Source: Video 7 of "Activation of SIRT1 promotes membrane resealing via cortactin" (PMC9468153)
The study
The authors wound the plasma membrane of cultured cells and isolated mouse muscle fibres with a laser, film the response, and test the roles of the deacetylase SIRT1, its activator resveratrol and the actin-binding protein cortactin.

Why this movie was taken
It belongs to the Sirt1 knockdown experiment in C2C12 mouse myoblasts, treated with Sirt1 siRNA for 48 h before wounding. From the order of the videos this should be the vehicle (DMSO) cell, paired with a resveratrol cell in the next video; the file itself carries no treatment label. Green is FM 1-43, a membrane-impermeable dye in the medium (10 µM); its fluorescence over the whole wounded cell is the readout. The red mark is the laser injury point. Single confocal panel. By the methods, images were taken every 5 s for 20 s before injury, during the injury period (a 1 µm × 1 µm area hit with a 405 nm laser 15 times over 20 s), and for 4 min afterwards. No clock or scale bar is visible.

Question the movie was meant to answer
After a laser wound, does FM 1-43 signal change in a myoblast with reduced SIRT1, and if so where and over what time?

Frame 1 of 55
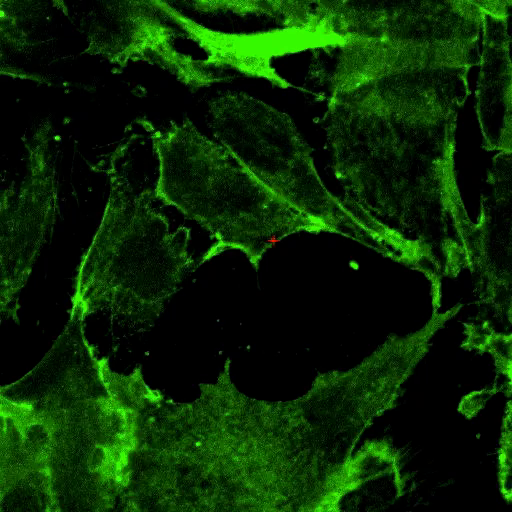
These C2C12 myoblasts are each sealed by a plasma membrane that keeps millimolar calcium, and the FM 1-43 in the medium, out of the cytoplasm. FM 1-43 fluoresces strongly only when inserted in lipid, and it cannot cross an intact bilayer, so it marks the cell surface until a hole lets it reach the abundant internal membranes. In other muscle work, calcium entering through a wound recruits repair proteins and vesicles and remodels cortical actin, closing the hole within seconds to minutes. SIRT1 deacetylates cortactin, an actin-binding protein, so the experiment asks whether a myoblast depleted of SIRT1 can still limit dye entry.

The target cell still appears intact: FM 1-43 outlines its margin and its contact with the neighbouring cell, while its interior is dim, with no focal accumulation at the laser mark on its free edge. The faint interior haze probably comes from the upper and lower membranes of a thin cell, plus some endocytosed dye. The free edge arcs inward between pointed attachments, as expected of a spread cell under contractile tension. One elongated neighbour is already intensely labelled throughout; it may be leaky or simply thicker, so it is a poor baseline. By the protocol, this should precede injury.

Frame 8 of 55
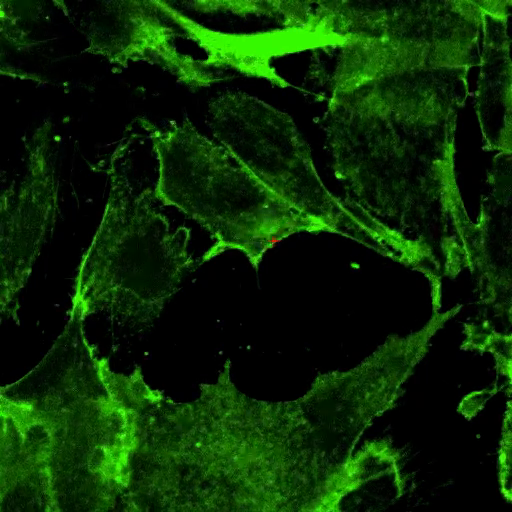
The target myoblast's plasma membrane has probably been breached, and FM 1-43 is entering from the medium. Its interior stays at baseline through frame 5, then a diffuse patch of dye clearly appears just inside the free edge at the laser mark by frame 7 and persists in frame 8. By the protocol's timing, this falls within the 20 s injury period, so fresh damage and any early repair would overlap.

The signal is strongest slightly inward of the mark, probably because dye passing through the hole is captured by nearby ER and vesicle membranes, which slows its spread; the rest of the cell remains dim. Calcium-triggered exocytosis or endocytosis could add some labelled membrane. The adjoining cell shows no comparable rise across the contact, arguing against a general increase in staining. The free edge keeps its shape, so the wound has not collapsed the cell's anchored cortex. Whether the hole is closing cannot yet be judged.

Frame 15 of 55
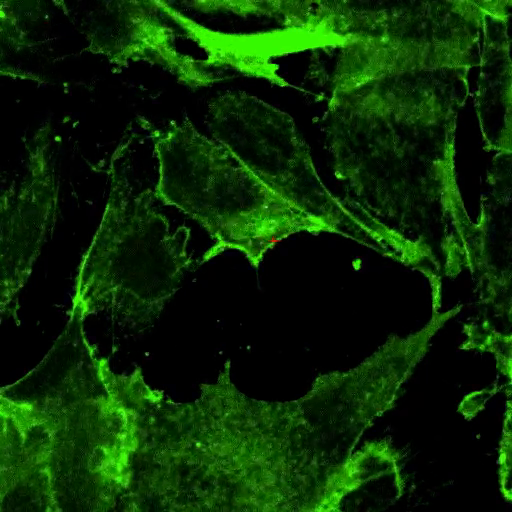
The myoblast is still accumulating FM 1-43, most simply because its wound remains open. The labelled zone brightens gradually and spreads from just inside the injury into the surrounding cytoplasm, along the free edge and toward the cell-cell contact. By the protocol's timing, frame 15 falls about half a minute after the laser stopped, so this rise is no longer fresh damage. Spreading of dye already inside, or endocytosis of labelled membrane, could contribute.

The signal remains steeply graded, consistent with internal membranes near the wound binding dye before it travels far. It now abuts a dim oval region that is probably the nucleus, whose interior has little membrane to stain; ER and other organelles packed beside it would explain the sharp boundary. The far side of the cell has changed little, and the neighbour across the contact stays dim. The free edge holds its shape, without visible blebbing or retraction. Slow resealing would fit reduced SIRT1, but this cell alone cannot show that.

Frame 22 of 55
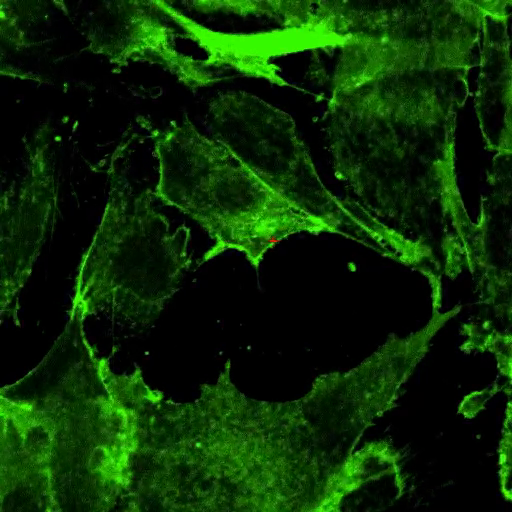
The myoblast is still gaining FM 1-43 roughly a minute after the laser should have stopped, but the membranes beside the injury have nearly finished loading. The brightest patch rises only about 4% over this interval and cytoplasm right at the mark is flat, while label extends deeper and the whole-cell signal climbs by about 15%. Dye already inside and merely spreading should dim near the wound as distant membranes brighten. It does not yet do so, which favours continued net entry, although dye released slowly from well-loaded membranes or endocytosis of labelled surface membrane could contribute.

The spread is gradual, and the dye front now passes along both sides of the dim oval and begins to outline its far side. This strengthens its identification as the nucleus: the nuclear envelope and surrounding ER form a continuous membrane network that can bind dye, while the nucleoplasm offers little lipid. The far end of the cell remains much dimmer, as repeated binding should slow the dye's advance.

The neighbour across the contact shows no comparable rise, so the leak remains specific to the wounded cell. Its free edge stays anchored, without visible blebbing, suggesting that the cortex is holding despite the leak.

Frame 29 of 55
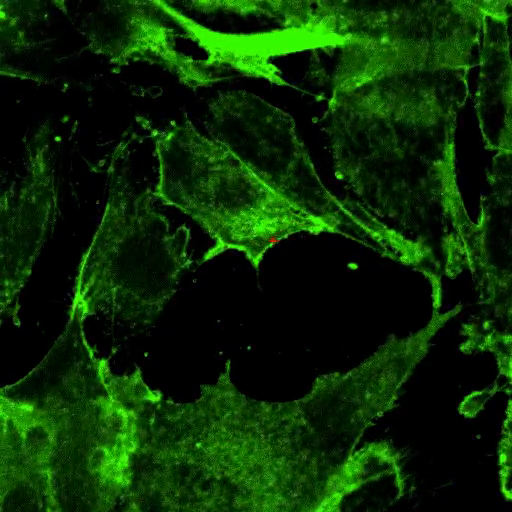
The myoblast is still accumulating FM 1-43 about a hundred seconds after the laser should have stopped, but the gain now comes from a widening labelled zone rather than a brighter core. The strong signal extends farther along the free edge and between that edge and the nucleus, and cytoplasm beyond the nucleus is modestly brighter, while the patch beside the wound keeps its earlier intensity. Little of that patch reaches the display limit, so its steadiness is probably real: the nearby membranes may be in balance with a continuing supply, or entry may be slowing. Spread without dimming of the core still fits an incompletely sealed hole.

The labelled region has turned granular, as expected if dye is partitioning into packed ER and vesicles, probably including some endosomes. The narrow strip between this region and the wounded edge took up dye early but has since dimmed slightly. Its label may be shifting inward as less dye enters at the edge, or organelles may be moving out of it; an actin-rich cortex that excludes most organelles would keep it dimmer in either case. The neighbour remains dim and the wounded edge holds its shape, so the leak is still confined to one cell, with no visible collapse.

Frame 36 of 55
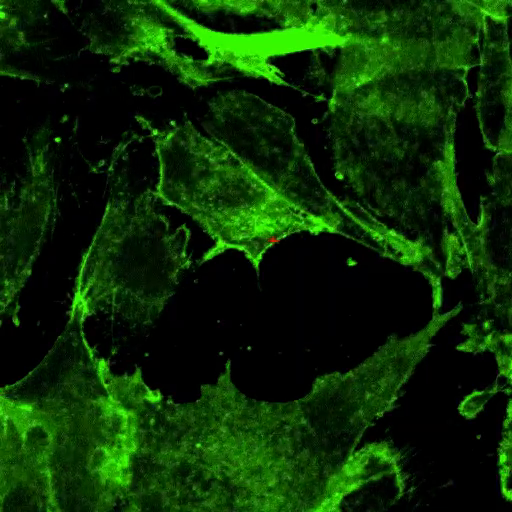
The myoblast's internal membranes are still taking up FM 1-43 more than two minutes after the laser should have stopped, and the gain is now mostly far from the wound. Cytoplasm beyond the nucleus is about a fifth brighter and more granular, so label surrounds the nucleus more completely and reaches toward the far end of the cell. The region beside the wound keeps about the same intensity, and its edge blends more gradually into the rest of the cytoplasm.

That flattening gradient suggests dye is passing from well-loaded membranes to emptier ones, probably through the ER network and cytosol. A small persistent leak would keep the source bright, but a sealed hole with redistribution is hard to exclude in this interval. Several intact cells brighten by roughly 4-10%, close to the wounded cell's total gain, so the total alone does not prove further entry; the larger rise beyond the nucleus is what stands out. The nuclear area has also brightened, probably from labelled membrane above and below it.

The adjoining cell stays dim and the free edge stays anchored, so the damage remains confined to one cell without visible collapse.

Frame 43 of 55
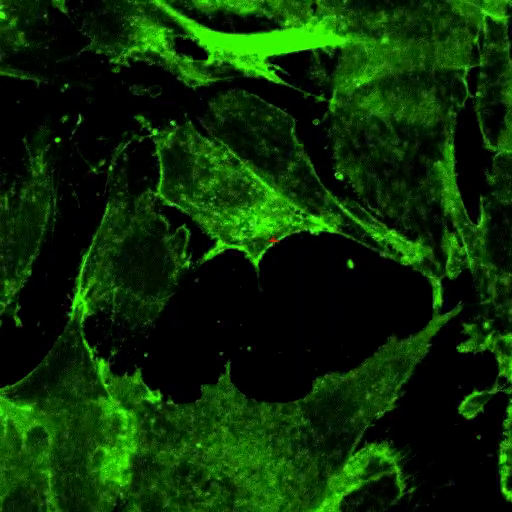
The myoblast's internal membranes are still slowly gaining FM 1-43 nearly three minutes after the laser should have stopped. The modest gain is mostly around and beyond the nucleus, where the cytoplasm is brighter with more distinct puncta, while the area beside the wound changes little. The nuclear area brightens along with the cytoplasm around it, probably as ER and vesicles above and below it fill with dye, and it still stands out as a dimmer oval.

The puncta could be organelles loaded by dye from the cytosol, or endosomes carrying labelled surface membrane inward; in other cells, and in C2C12 cultures, wounding stimulates such endocytosis (PMC3776555). The dim zone just inside the far margin persists, perhaps because that thin periphery holds few organelles, or because little dye has reached it.

The adjoining cell has not brightened in step, so general staining or dye uptake does not explain the rise. Slow net entry remains likely because no part of the wound region is losing signal, but transfer from loaded to emptier membranes behind a sealed surface is still possible.

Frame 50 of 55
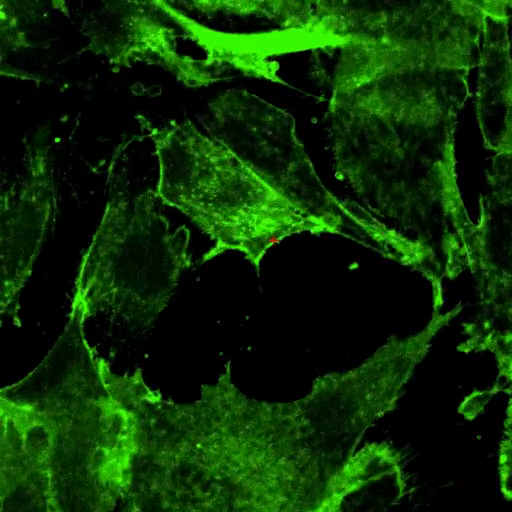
The wounded myoblast's dye uptake has slowed almost three and a half minutes after the laser should have stopped. Its whole-cell FM 1-43 signal rises only about 3% over this interval, mostly in the cytoplasm around and beyond the nucleus, while the region beside the wound stays about as bright. In laser-injury assays on human myoblasts, a plateau in dye entry is read as repair and an unabated rise as failure (PMC7432481); this cell is approaching the first pattern. The slowing could reflect a shrinking or closed hole, but also membranes near equilibrium with incoming dye, so it does not establish resealing. The nucleus remains a dimmer oval. The far margin also remains dim, favouring sparse organelles there over dye simply not having arrived.

The small dark spaces beside the cell-cell contact stand out more as the cytoplasm around them fills, but they were in the same place, at about the same size, before the injury. They are therefore not swelling caused by the wound; they are probably medium-filled gaps between the two cells, or vacuoles that already existed.

The intensely labelled elongated neighbour has put out a rounded bleb, which appears within one frame (frame 47) and persists. Blebbing means membrane has locally detached from the cortex, so this cell may already have been compromised. The wounded cell shows no such bleb.

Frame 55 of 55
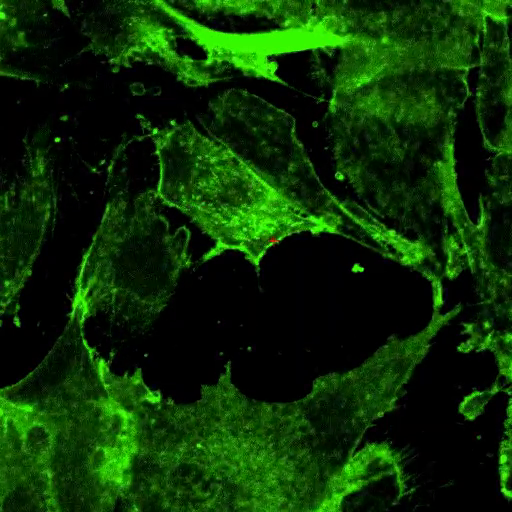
The wounded myoblast ends the recording with its internal membranes still heavily loaded with FM 1-43, nearly four minutes after the laser should have stopped. Its signal creeps up by a further 4-5%, but intact cells in the field brighten by about as much, so little of this need be new entry. The part more specific to this cell is a slightly larger gain around the nucleus, where the cytoplasm looks more granular, and in the narrow strip beside the wounded edge. The nucleus is still a dimmer oval, and the dark spaces near the cell-cell contact do not grow.

Over the whole movie, dye entered at the wound and loaded the nearest membranes within about half a minute of the laser stopping, then spread past and around the nucleus ever more slowly, with the whole-cell signal ending at a little over twice its baseline. The adjoining cell stayed dim, so the rise depended on injury. This prolonged uptake fits slow or incomplete resealing in a SIRT1-depleted cell, but slow transfer of dye already inside and endocytosis could also extend it, and the late slowing could mean closure or equilibrium. The anchored edge shows that the cell's overall shape survived. Attributing the leak to SIRT1 loss requires comparison with control-siRNA cells, and any resveratrol effect requires the paired cell.

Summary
The myoblast's plasma membrane normally keeps FM 1-43 outside, so dye reaching the internal membranes reports a breach. Times assume 5 s per frame, with the laser firing at about 20–40 s. The target cell was dim inside until a first trace of dye appeared beside the mark at about 25 s (frame 6) and a clear patch at 30 s (frame 7). By 70 s (frame 15), the membranes nearest the wound were almost fully loaded. After that the core changed little and the gain moved outward: by 140 s (frame 29) the labelled zone had widened along the free edge and beside the nucleus, and by 210 s (frame 43) granular label surrounded the nucleus. Uptake then slowed, rising about 3% from frame 43 to 50; the last few per cent (frames 50–55) were largely matched by intact cells. The whole-cell signal ended at about 2.3 times baseline. Repeated binding to ER and vesicles probably slowed the dye's spread. The adjoining cell stayed dim and the edge stayed anchored, so the leak was local and the cortex held.

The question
Yes: FM 1-43 rises inside the wounded myoblast, first beside the injury and then around and beyond the nucleus, for most of the four minutes after the laser. Frames 1 and 6–15 show baseline and onset, frames 22–43 the spread, and frames 43–55 the slowing. The dim adjoining cell argues against a general staining increase as the main cause, though intact cells do brighten by up to about a third over the movie. The movie answers where and when clearly for this cell, but only partly answers what it means for repair. In human myoblast assays a plateau is read as repair and an unabated rise as failure (PMC7432481); this cell slows late. Few pixels reach the display limit, so saturation is a minor concern, but redistribution and endocytosis still cloud the closure time. The next video in the series, presumably the resveratrol cell, shows similar fast local loading and slow spread, and so do other wounded cells from the same paper, so this pattern alone does not identify SIRT1 loss. SIRT1's role requires control-siRNA cells, proof of knockdown and replicates; treatment is unlabelled. SIRT1 is also not the only cortactin deacetylase: in vitro, HDAC6 is the main one (PMC13278358).

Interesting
First, the cytoplasm becomes more punctate late, far from the wound (frames 43–55). The puncta could be organelles stained from the cytosol or endosomes carrying surface membrane. I am confident of the puncta, unsure of their origin. Adding FM 1-43 at different times after wounding, with endosome and ER markers and an endocytosis inhibitor, would separate these.

Second, loading is fast at the wound but slow farther away: zones reach half their final rise at about 30 s beside the mark, 105 s near the nucleus and 155–175 s beyond it. Dye hopping between membranes would give such a slowing front even with a steady source, so a late whole-cell rise need not mean a late-closing hole. I am confident of the order, less so of the cause. Washing FM 1-43 out, or quenching it outside, soon after wounding would show how much of the spread needs fresh dye.

Third, the dye peaks inside the cell, without an obvious bright cap at the wounded edge, and the strip beside the edge dims slightly in mid-movie before recovering. A membrane repair cap may be weak, or the dye may simply collect where organelles are dense. Confidence is low from one focal plane. Three-dimensional imaging of dysferlin, actin and cortactin would test this.

